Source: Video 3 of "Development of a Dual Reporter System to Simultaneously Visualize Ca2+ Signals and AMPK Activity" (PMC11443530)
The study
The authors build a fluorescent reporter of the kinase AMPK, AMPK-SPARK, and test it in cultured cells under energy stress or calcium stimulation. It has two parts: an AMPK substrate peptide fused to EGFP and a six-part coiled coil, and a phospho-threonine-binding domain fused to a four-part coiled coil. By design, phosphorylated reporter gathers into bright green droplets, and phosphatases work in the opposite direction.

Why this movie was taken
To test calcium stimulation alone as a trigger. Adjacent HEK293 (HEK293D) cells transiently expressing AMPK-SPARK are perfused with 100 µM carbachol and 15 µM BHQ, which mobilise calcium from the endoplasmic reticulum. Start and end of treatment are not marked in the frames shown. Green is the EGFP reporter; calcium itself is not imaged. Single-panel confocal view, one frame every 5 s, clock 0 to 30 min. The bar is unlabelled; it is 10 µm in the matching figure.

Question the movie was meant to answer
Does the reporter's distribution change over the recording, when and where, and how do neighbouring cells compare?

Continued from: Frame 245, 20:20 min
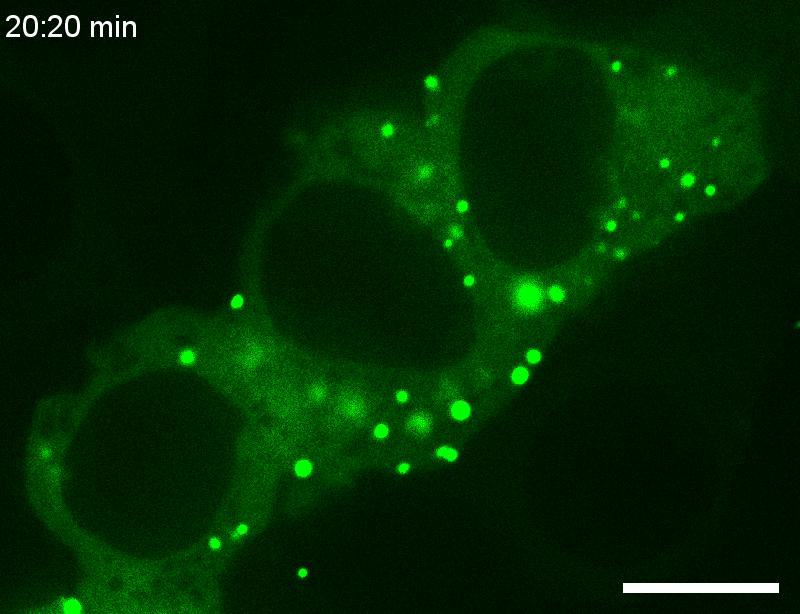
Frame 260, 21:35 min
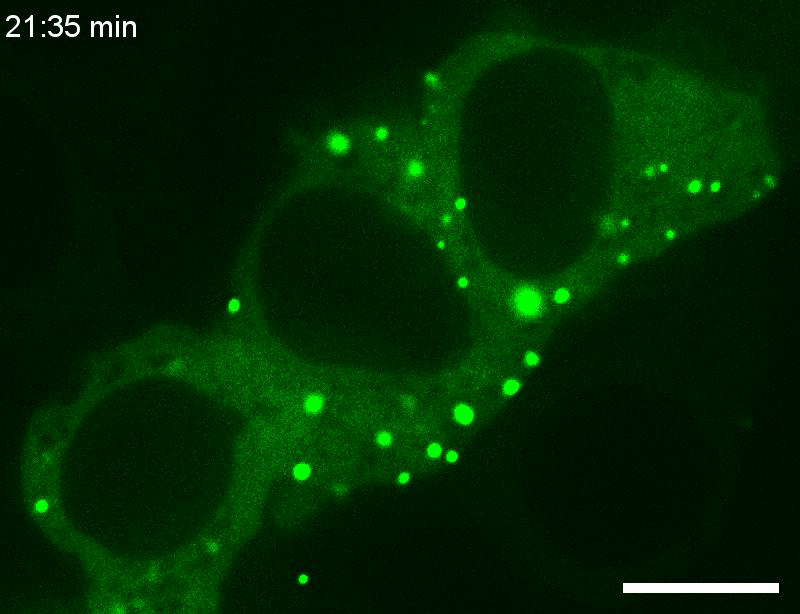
All three cells still hold AMPK-SPARK in droplets about seven and a half minutes after the drug label disappeared, but the balance is starting to shift back. Dispersed signal in the near and middle cells has risen slightly from its low point around 18:00, by roughly a fifth of what condensation removed, while the far cell has barely changed. The far and near cells also show fewer small droplets. Both droplets on the far cell's crest vanish by 21:00. Below the near cell's nucleus, one droplet of a pair is gone by 20:30, and the other fades steadily to a trace by 21:35. Large droplets largely persist. Dephosphorylation could explain both changes, since small droplets should lose material fastest. Growth of large droplets at their expense would not by itself refill the cytosol. Small droplets are easily lost from focus, so partial dissolution remains tentative.

Depth movement is certainly active: a haze in the middle cell sharpens into a large droplet from 21:00, and another appears full-sized near its upper margin by 21:35.

The middle cell's lower doublet separates by 20:30 and stays apart, so it was overlap or brief contact, not slow fusion. The close pair on its outer flank also moves apart.

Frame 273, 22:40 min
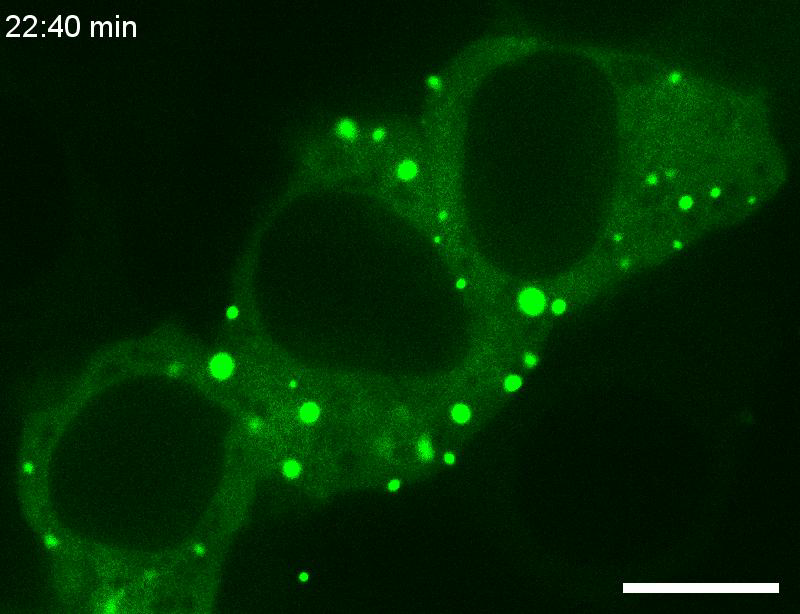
All three cells still hold AMPK-SPARK in droplets more than eight and a half minutes after the drug label disappeared, so enough reporter stays phosphorylated to sustain many crosslinks. The dispersed pool nevertheless remains above its low point in the near and middle cells, by about a fifth to a quarter of the lost signal, and may be edging up in the far cell. Some reporter has therefore probably been released, as expected if phosphatases are slowly gaining ground.

Single small droplets are poor evidence for that. One reappears on the far cell's crest at 21:45, blurs, and is back by 22:40, and the near cell regains a second on its outer flank by 21:55. A large droplet on the middle cell's upper margin likewise fades to nothing by 22:10 and returns by 22:40, so passage through focus explains such losses.

Beside the near cell's nucleus, a haze at 22:10 sharpens into a large, round droplet by 22:20. It may be the fused droplet lost there at 19:55, though its identity is uncertain.

At the middle cell's lower margin, one droplet becomes elongated by 22:30, perhaps by fusion or overlap with a neighbour.

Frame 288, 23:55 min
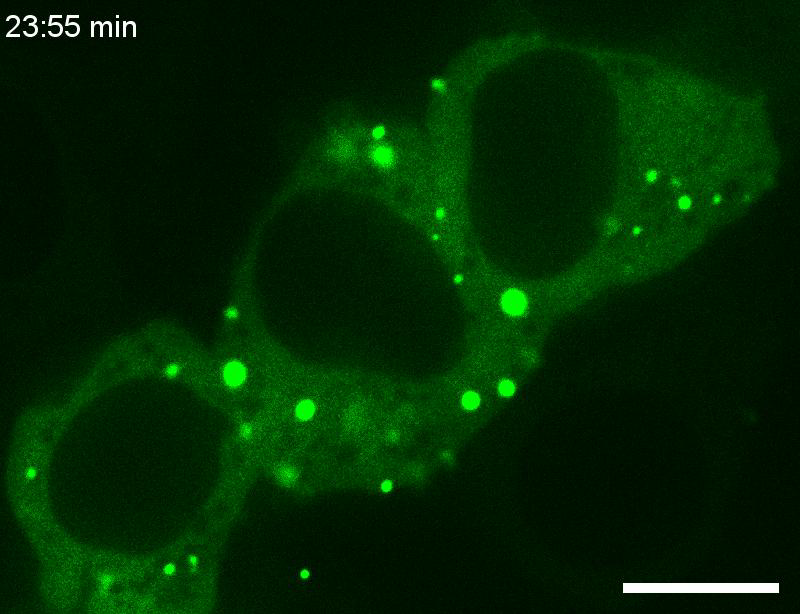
All three cells still hold large AMPK-SPARK droplets about ten minutes after the drug label disappeared, while their dispersed reporter slowly increases. The middle cell has regained about a third of the signal it lost, and the far and near cells about a fifth. Smaller droplets are thinning at the same time. The far cell's crest droplet dims to nothing by 23:30, some others there fade, and several along the middle cell's lower margin become haze by 23:55. Phosphatases releasing reporter would produce both changes, with large droplets lasting longest because they hold most material. Some individual losses are still movement through focus: a near-cell flank droplet fades and returns by 23:55.

The elongated body at the middle cell's lower margin resolves into two droplets by 23:05, so my suggested fusion was overlap or brief contact. Between the far and middle nuclei, a small droplet moves away from the large one, returns close beside it at 23:40, and is gone by 23:55. They probably fused, though so small an addition would barely enlarge the big droplet, and loss from focus is possible.

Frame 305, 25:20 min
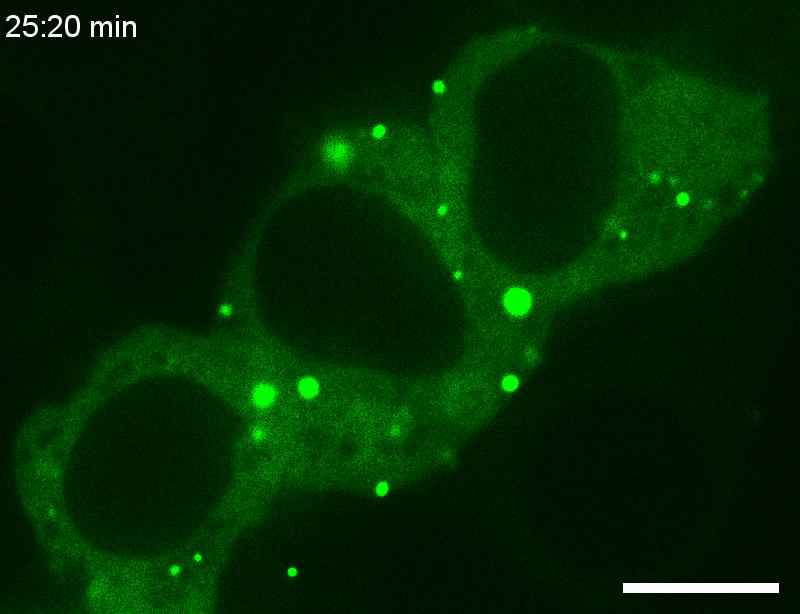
All three cells still hold AMPK-SPARK in large droplets more than eleven minutes after the drug label disappeared, but part of the reporter has returned to the cytosol: about a third of the lost dispersed signal in the middle cell and somewhat over a fifth in its neighbours. Smaller droplets continue to thin. In the narrow cytoplasm between the far and middle nuclei, the smallest of three fades steadily in place and is gone by 25:20, while its two neighbours stay visible. Together these fit gradual dephosphorylation and partial dissolution better than earlier flickering losses did.

Depth movement still explains many single disappearances. The large droplet on the middle cell's free flank blurs at 24:50, partly resharpens at 25:05, then vanishes, too abruptly for easy dissolution. Near the border with the near cell, a droplet above a larger one blurs and fades in place by 24:40 without touching it, so it more likely left focus than fused.

The larger droplet then touches another at 25:05, yet they are apart by 25:20, so this contact was brief or merely overlap in depth.

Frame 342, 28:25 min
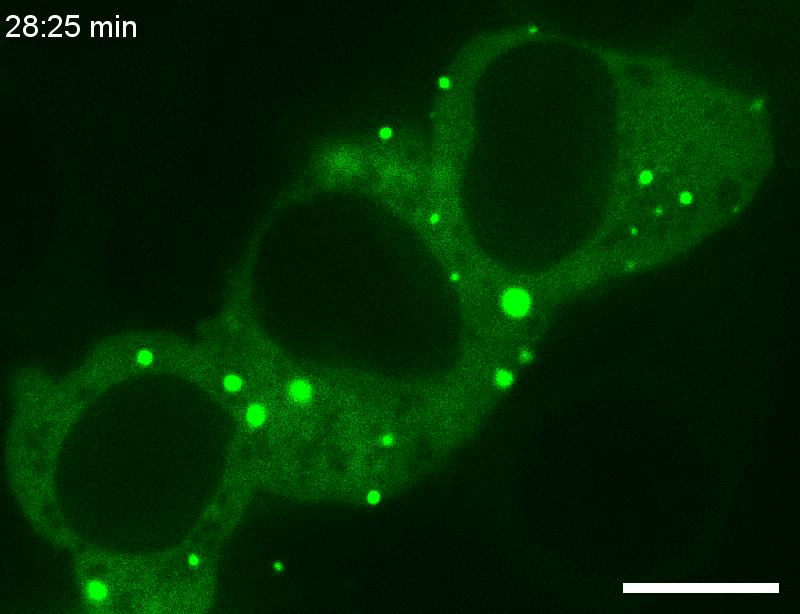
All three cells still hold AMPK-SPARK in bright droplets more than fourteen minutes after the drug label disappeared, while roughly a quarter to a third of the lost dispersed signal has come back. Recovery has slowed in the far and middle cells and continues gently in the near cell. Reporter is therefore being released, yet enough stays phosphorylated to sustain the larger droplets, through lingering AMPK activity, slow phosphatases or both; the movie cannot separate these.

The two small survivors between the far and middle nuclei persist, and the far cell's outer cytoplasm keeps several, while a faint one there sharpens by 26:50 and stays bright. The near cell's droplet above its nucleus likewise emerges from haze, and beside the middle nucleus a haze sharpens by 26:35 where a droplet had faded earlier. Two on the near cell's outer flank at 25:50 are gone by 26:20. Depth movement thus explains most individual gains and losses, even while the dispersed pool as a whole has grown.

At the near cell's lower margin, a close pair touches at 26:20 and remains one body from 26:50, probably a late fusion showing the droplets are still liquid-like. By contrast, a smaller droplet near the middle-cell border touches a large one at 27:25 but is apart by 28:25, so that contact was brief or only overlap.

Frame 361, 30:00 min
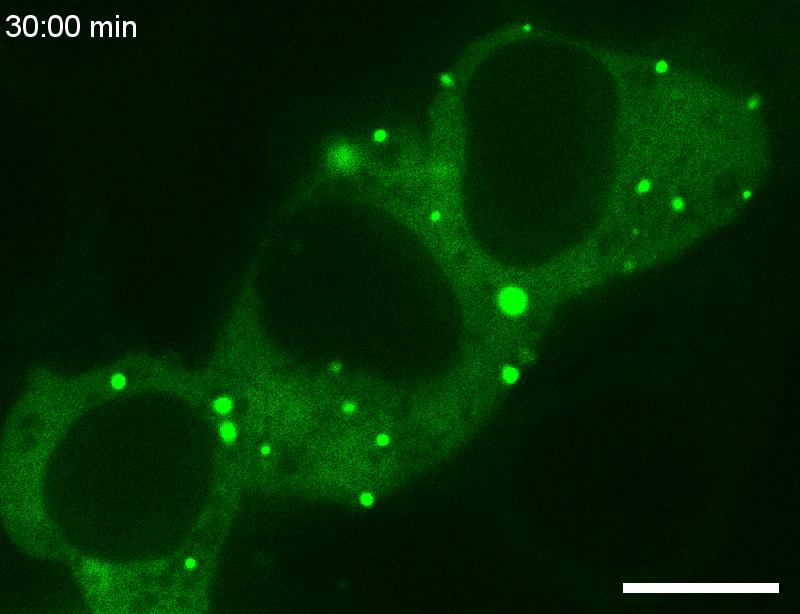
All three cells end the recording with AMPK-SPARK only partly returned to the cytosol, about sixteen minutes after the drug label disappeared. A few large droplets persist in each, but dispersed signal has regained roughly a third of what condensation removed, and far fewer droplets remain than soon after onset. Seven minutes of treatment was therefore followed by a phosphorylated reporter state that outlasts it and decays slowly, whether through lingering AMPK activity, slow phosphatases or protected phosphosites. Fusion and focus loss also lower droplet number, so the refilling cytosol is the better sign of reversal.

Most late changes in single droplets are movement in depth. The near cell's droplet above its nucleus blurs at 28:55 and is sharp by 29:10, and one beside the middle-cell border dims around 29:30 and returns by 30:00, close to its neighbour but unmerged. The middle cell's large droplet facing the near cell becomes haze by 28:55, while full-sized droplets appear at the far cell's margin from 29:05. Two tiny droplets, in the far cell's outer cytoplasm and between the far and middle nuclei, disappear by 30:00, in keeping with slow dissolution.

The cells thus differed mainly in when they condensed; all began to reverse, none finished. Without a phosphorylation-dead control here, the AMPK link rests on reporter design.

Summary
AMPK-SPARK reports the balance between AMPK and opposing phosphatases: phosphorylated reporter should crosslink into droplets, and dephosphorylation should release it. All three main cells kept it dispersed until carbachol and BHQ arrived (label 07:00 to 14:00). After minutes of apparent quiet, probably while calcium acted through CaMKK2 and AMPK, each cell condensed within about a minute: the far cell by 10:55, the middle by 11:30, the near from 12:45 to 13:35. A fourth, much brighter cell beside the near one, seen only at its margin, lost some 40% of its dispersed signal between 13:45 and 15:05, so it probably condensed last. Dispersed signal fell as droplets grew, so existing reporter was redistributed. Droplets fused and coarsened.

After the label went, large droplets lasted to the end, but dispersed signal reached its low point in the near and middle cells around 18:00 and then slowly recovered. By 30:00 all three cells had regained roughly a third of the lost signal, while droplets became far fewer. Reversal was slow and incomplete.

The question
The reporter's distribution clearly changes: dispersed at 00:00, condensed in the far and middle cells by 12:35, and in all three by 13:35. Droplets arise scattered through the cytoplasm while nuclei stay nearly empty. Neighbours respond alike but at different times, with the near cell about two minutes behind the far one. The movie answers when, where and how neighbours compare for these cells. It answers reversal partly: recovery of dispersed signal is measurable but comes from one focal plane. It does not show that calcium rose or that AMPK caused condensation, because calcium is not imaged and no phosphorylation-dead reporter or AMPK inhibition appears here.

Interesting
1. Adjoining cells condense abruptly in far-middle-near order, and the very bright cell next in line probably follows. The three main cells start with similar dispersed signal and the brightest goes last, so more reporter does not mean earlier condensation; a larger substrate pool may even take longer to phosphorylate. Differing calcium-CaMKK-AMPK responses could set the delay: in airway smooth muscle, Gq-linked muscarinic activation of AMPK needs calcium and CaMKK1 and CaMKK2 (PMC10520882). Spread between cells is also possible. Staggering is certain, its cause is not. Image calcium alongside, in many cell groups, with and without gap-junction blockers.

2. Large droplets outlast the stimulus while small ones thin and the cytosol partly refills. Companion recordings with glucose removal plus ATP and BHQ show the same pattern: after their label goes, droplets become sparse and a few large ones survive. AMPK may stay active, or the binding domain may shield phosphosites. Slow, partial reversal is well supported; its mechanism is a guess. Add AMPK or CaMKK2 inhibitors after condensation and measure reporter phosphorylation.

3. Some droplets fuse and round up (17:50–18:50), while others touch and part. This suggests liquid-like condensates, so droplet count can fall without AMPK activity falling, and dispersed signal is the safer measure. I am fairly confident of fusion, less so of non-fusing contacts. Fast z-stacks and photobleaching would test both.

